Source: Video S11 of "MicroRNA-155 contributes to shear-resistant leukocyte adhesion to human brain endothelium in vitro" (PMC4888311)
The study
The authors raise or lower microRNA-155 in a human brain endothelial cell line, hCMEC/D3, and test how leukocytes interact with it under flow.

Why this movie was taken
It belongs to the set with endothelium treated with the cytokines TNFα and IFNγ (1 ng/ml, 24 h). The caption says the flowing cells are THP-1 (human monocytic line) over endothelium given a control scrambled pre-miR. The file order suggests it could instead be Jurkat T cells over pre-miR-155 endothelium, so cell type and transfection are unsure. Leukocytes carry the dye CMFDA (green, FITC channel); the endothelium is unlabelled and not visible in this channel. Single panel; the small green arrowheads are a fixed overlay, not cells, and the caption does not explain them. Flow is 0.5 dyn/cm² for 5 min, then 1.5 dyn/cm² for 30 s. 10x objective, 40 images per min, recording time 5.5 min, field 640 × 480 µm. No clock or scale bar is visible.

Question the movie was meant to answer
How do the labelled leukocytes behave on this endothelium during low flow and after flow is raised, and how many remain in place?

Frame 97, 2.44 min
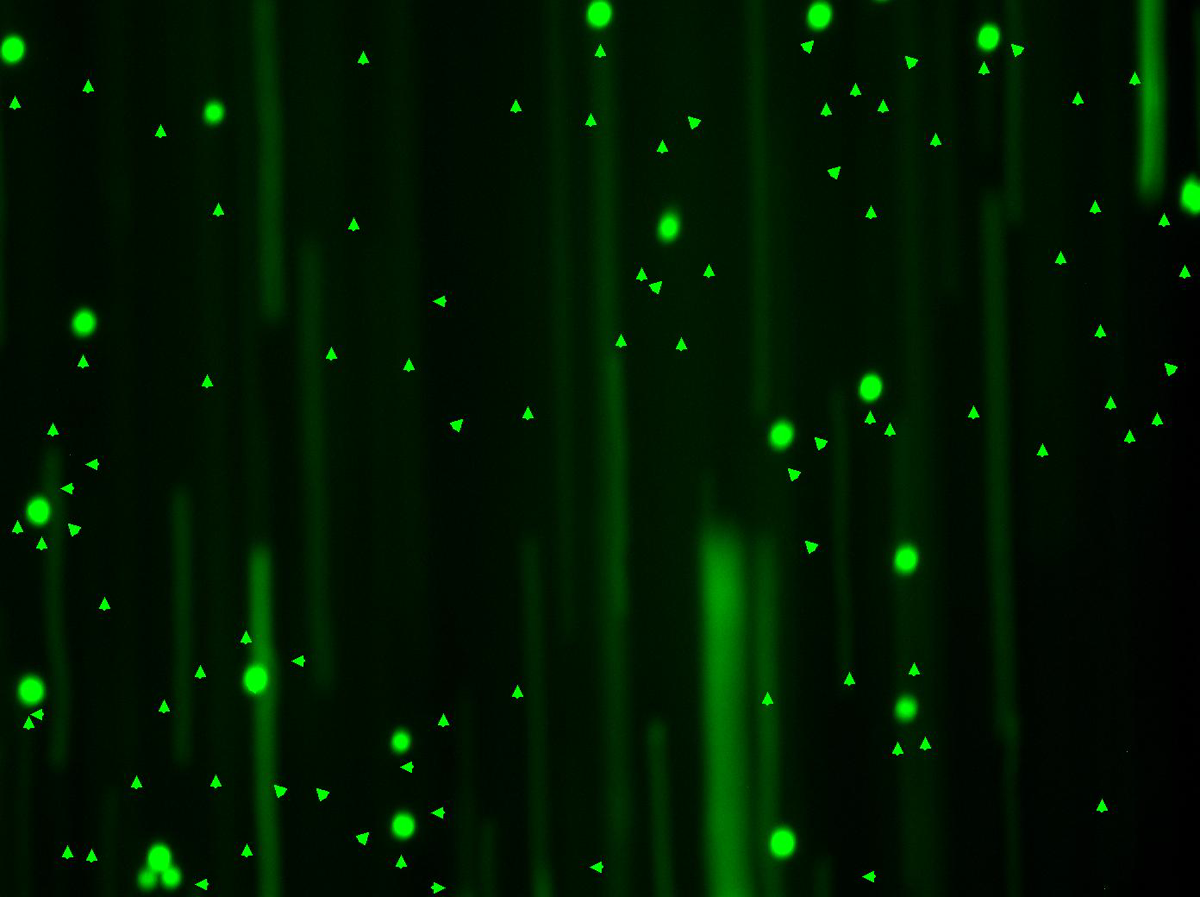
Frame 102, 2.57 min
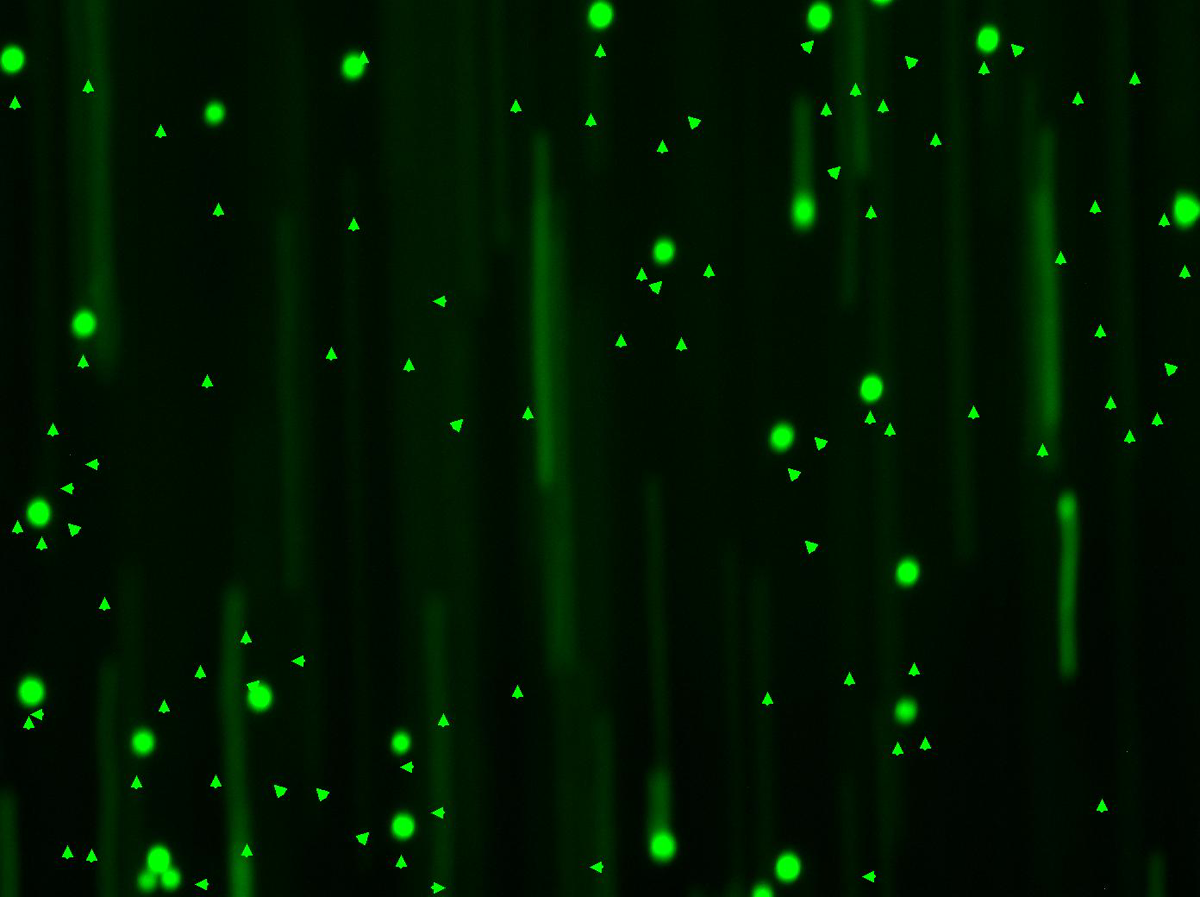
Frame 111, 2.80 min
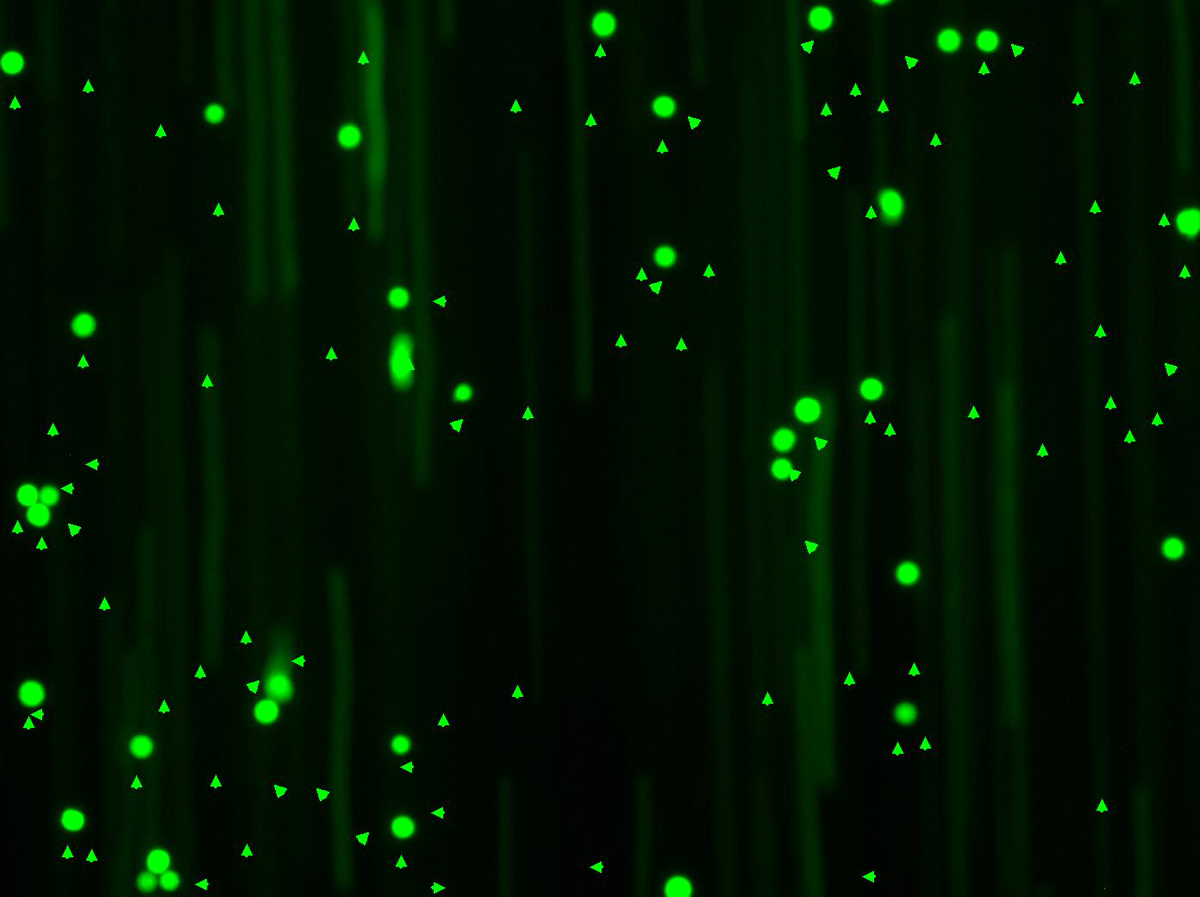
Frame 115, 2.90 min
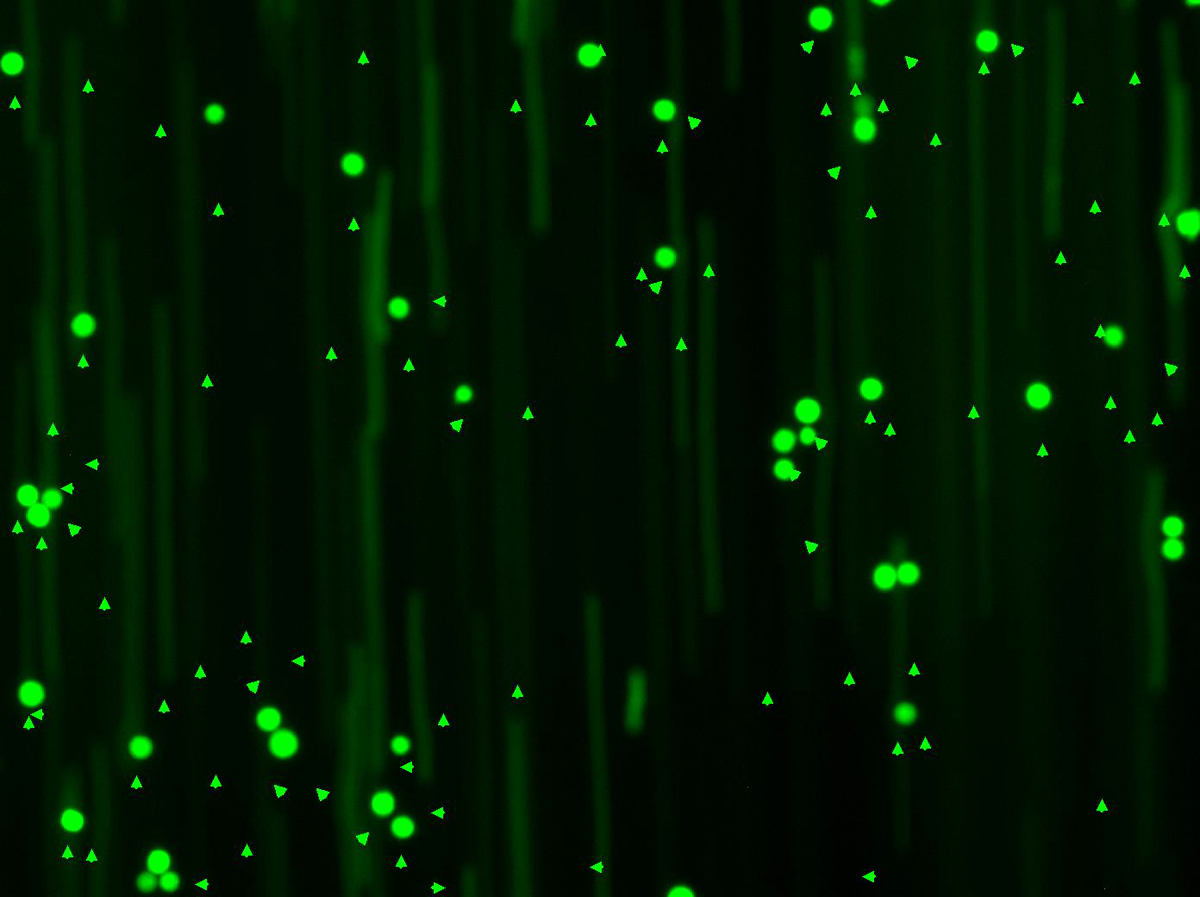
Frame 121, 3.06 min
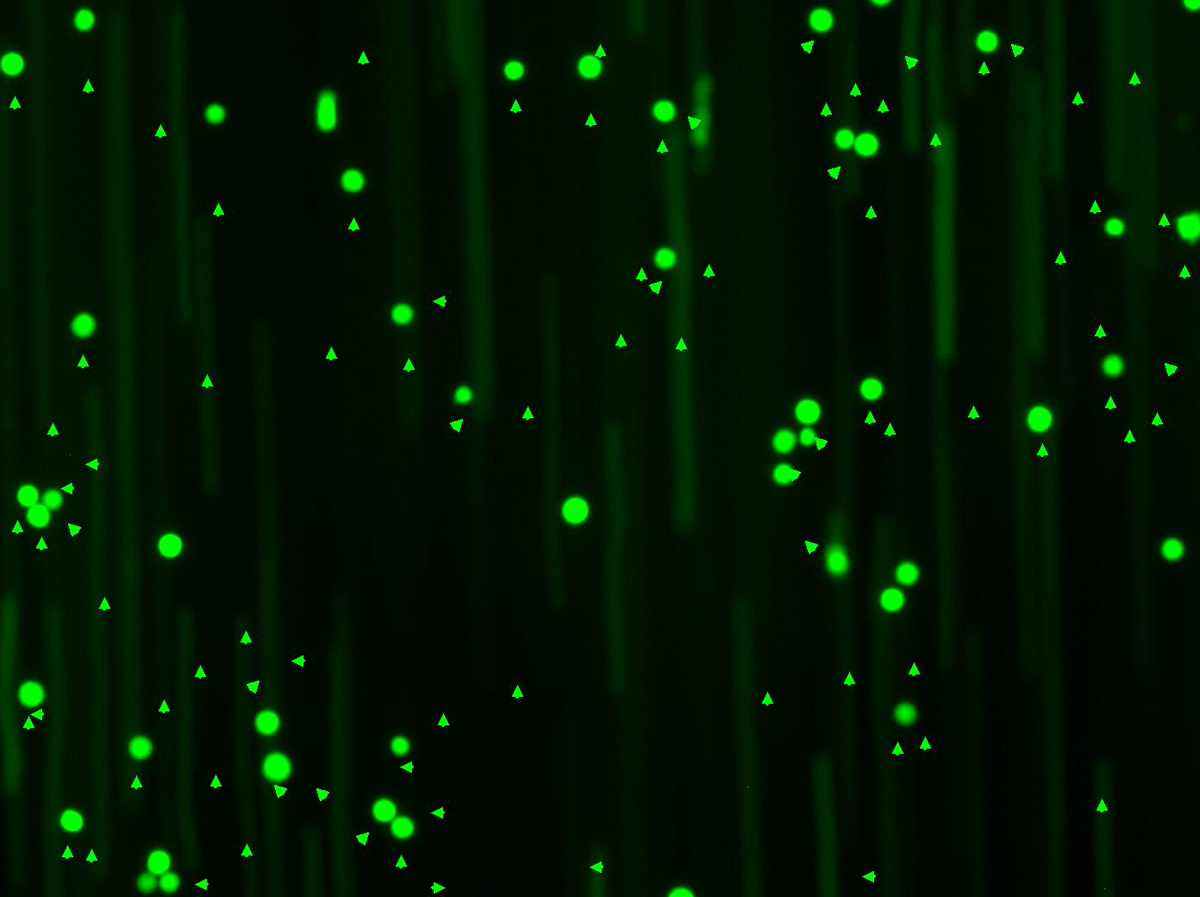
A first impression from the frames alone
New arrests cluster beside bound cells, upstream and downstream about equally. From tracking reported earlier: about 22 of 92 arrests fell within 15 µm of a bound cell, against about 6 expected for random placement. Known: bound leukocytes disturb local flow and can capture others through PSGL-1 and L-selectin. Upstream blocking alone would not give a near-equal upstream/downstream split, so a sheltered wake, secondary tethering or ligand-rich endothelium must contribute. Some cells touching neighbours are still swept off, so contact assists without securing.

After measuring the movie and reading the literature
Arriving immune cells stop beside stuck ones
In this movie 16 of 96 flowing immune cells stopped within about one cell width of an already stuck cell, roughly twice the 8 expected if cells landed at random in their own flow lanes, but why they do so was not tested.

Do leukocytes already stuck to inflamed brain endothelium help stop the next ones? Nothing in these movies tests the mechanism: no blocking, no ligand map, no beads, and frames 1.5 s apart. What can be tested is whether arrests crowd round bound cells. They do, more weakly than the first reader said.

In the main movie 8 of 96 arrests fell within 15 µm of a bound cell, not 22 of 92, and at that radius the excess is borderline. Within 18 µm there were 16, where landing at random in each cell's own lane predicts 7.8; measured lane flux gives 7.6. So the reader's own refutation test is passed at 18-21 µm, and nothing is left at 30 µm. Final positions agree: 12 pairs under 15 µm against 6.3. Some of the count is artefact: 3-4 of the 16 are bound cells rolling past a neighbour, and a strict filter leaves 8 against 4.1, p=0.04-0.08.

The reader argued from an equal upstream/downstream split that more than upstream blocking is needed. The split is 8:7, or 5 upstream, 2 downstream and 9 lateral; so few events exclude nothing. Contact did not change retention (10 of 14 against 58 of 75).

Among sister movies, S12 shows a weak excess (8 of 69 against 4) with no upstream bias (3:5). S10 needed a correction: I had first tracked its late-appearing arrowheads as cells, which faked upstream contacts. Those figures are withdrawn. With 75 arrowheads masked, S10 still has 20 of 79 contact arrests against 6.2 expected, and 17 of 20 are upstream of the bound cell (p=0.003). Among neighbours that hardly moved it is 12 of 14, but measured from landing sites only 14 of 20 (p=0.12), so creep may explain part. S10 also has an excess at 30 µm (37 against 18), pointing to patchy endothelium.

I favour contact-range stopping plus patchiness (about 50%), with cell-sized sticky patches close behind (35%); the main movie cannot separate them. A sheltered wake has little support. Selectin tethering is untested, and cell identity in the main movie is unsure.

The paper gives cells per field only (Figs 1-2, MOESM2 text). The nearest paper opened, PMC3281875, reports downstream capture of tumour cells by bound neutrophils. Capture near bound cells is thus a known kind; the upstream majority is new but rests on one movie. Bead controls, L-selectin/PSGL-1 blockade and faster imaging would decide.

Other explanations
1. Sticky endothelial patches the size of a cell or a few cells (VCAM-1-rich): about 35%. For: lateral contacts dominate main (9 of 16); S10 excess reaches 30 µm; S10 landing-site direction not significant (14:6). Against: a static patch has no time order, yet S10 is 17:3; main has no excess at 21-80 µm. Cannot be separated from contact stopping in main.
2. Tracking artefact as the whole excess in main: about 15%. For: 3-4 of 16 contacts are re-counted rollers; strict filter only p=0.042-0.083. Against: track-independent final pairs 12 vs 6.3.
3. Unequal lane delivery: rejected as main cause; lane and flux nulls hardly change expectation.
4. Clumps arriving together: 0 same-frame co-arrivals among main's 16 contacts; slower clumps not excluded.
5. Downstream sheltered wake: little support; 2 of 16 in main, 2 of 20 in S10, but 4 of 8 contacts in S12 are in the downstream half or sector range (2 up, 4 down, 2 lateral), so not excluded there.
6. Downstream creep of the first cell off a sticky site: may explain part of the S10 bias (17:3 falls to 14:6 from landing sites), not all (still neighbours 12:2).
7. PSGL-1/L-selectin tethering: untested.

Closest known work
PMC3281875 (opened), the nearest. Same: a bound leukocyte disturbs local flow, and drag is least when two bodies touch, aiding capture of passing cells. Differs: tumour cells on neutrophils, captured downstream, not upstream or laterally. Left as new: only the numbers for leukocytes on brain endothelium, and an upstream majority in one movie.
PMC5372244 (opened by keyword): same lab and assay, counts; no clustering in passages returned.
PMC4888311: source.
Secondary leukocyte capture and hydrodynamic recruitment are known from memory only; searches 27, 28, 31, 32, 35, 36 did not return the primary papers.

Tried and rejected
WITHDRAWN: my first S10 numbers (39 contacts, 32:7 upstream, p=7e-5, 27:6, 21-40 µm pair ratio 1.6). The S10 arrowheads fade in late and a check masked only 1 of about 75, so arrowheads below cells were tracked as cells and faked upstream contacts: 162 tracks, 85 starting as they appeared. Redone two ways: dropping objects present from frame 89 (17 of 70 vs 4.7; 14:3, landing 12:5) and masking 75 arrowheads (20 of 79 vs 6.2; 17:3, landing 14:6). Main and S12 were masked correctly (87 and 64 components, 0 tracks on overlay).
Also: first tracker merged touching cells, second split bright ones; hop filter over-strict; S1 tracking noisy (305 tracks, 24:18); MOESM14 4:5, scale uncertain. Contact gave no retention effect in main or S10 (16 of 17 vs 53 of 57).

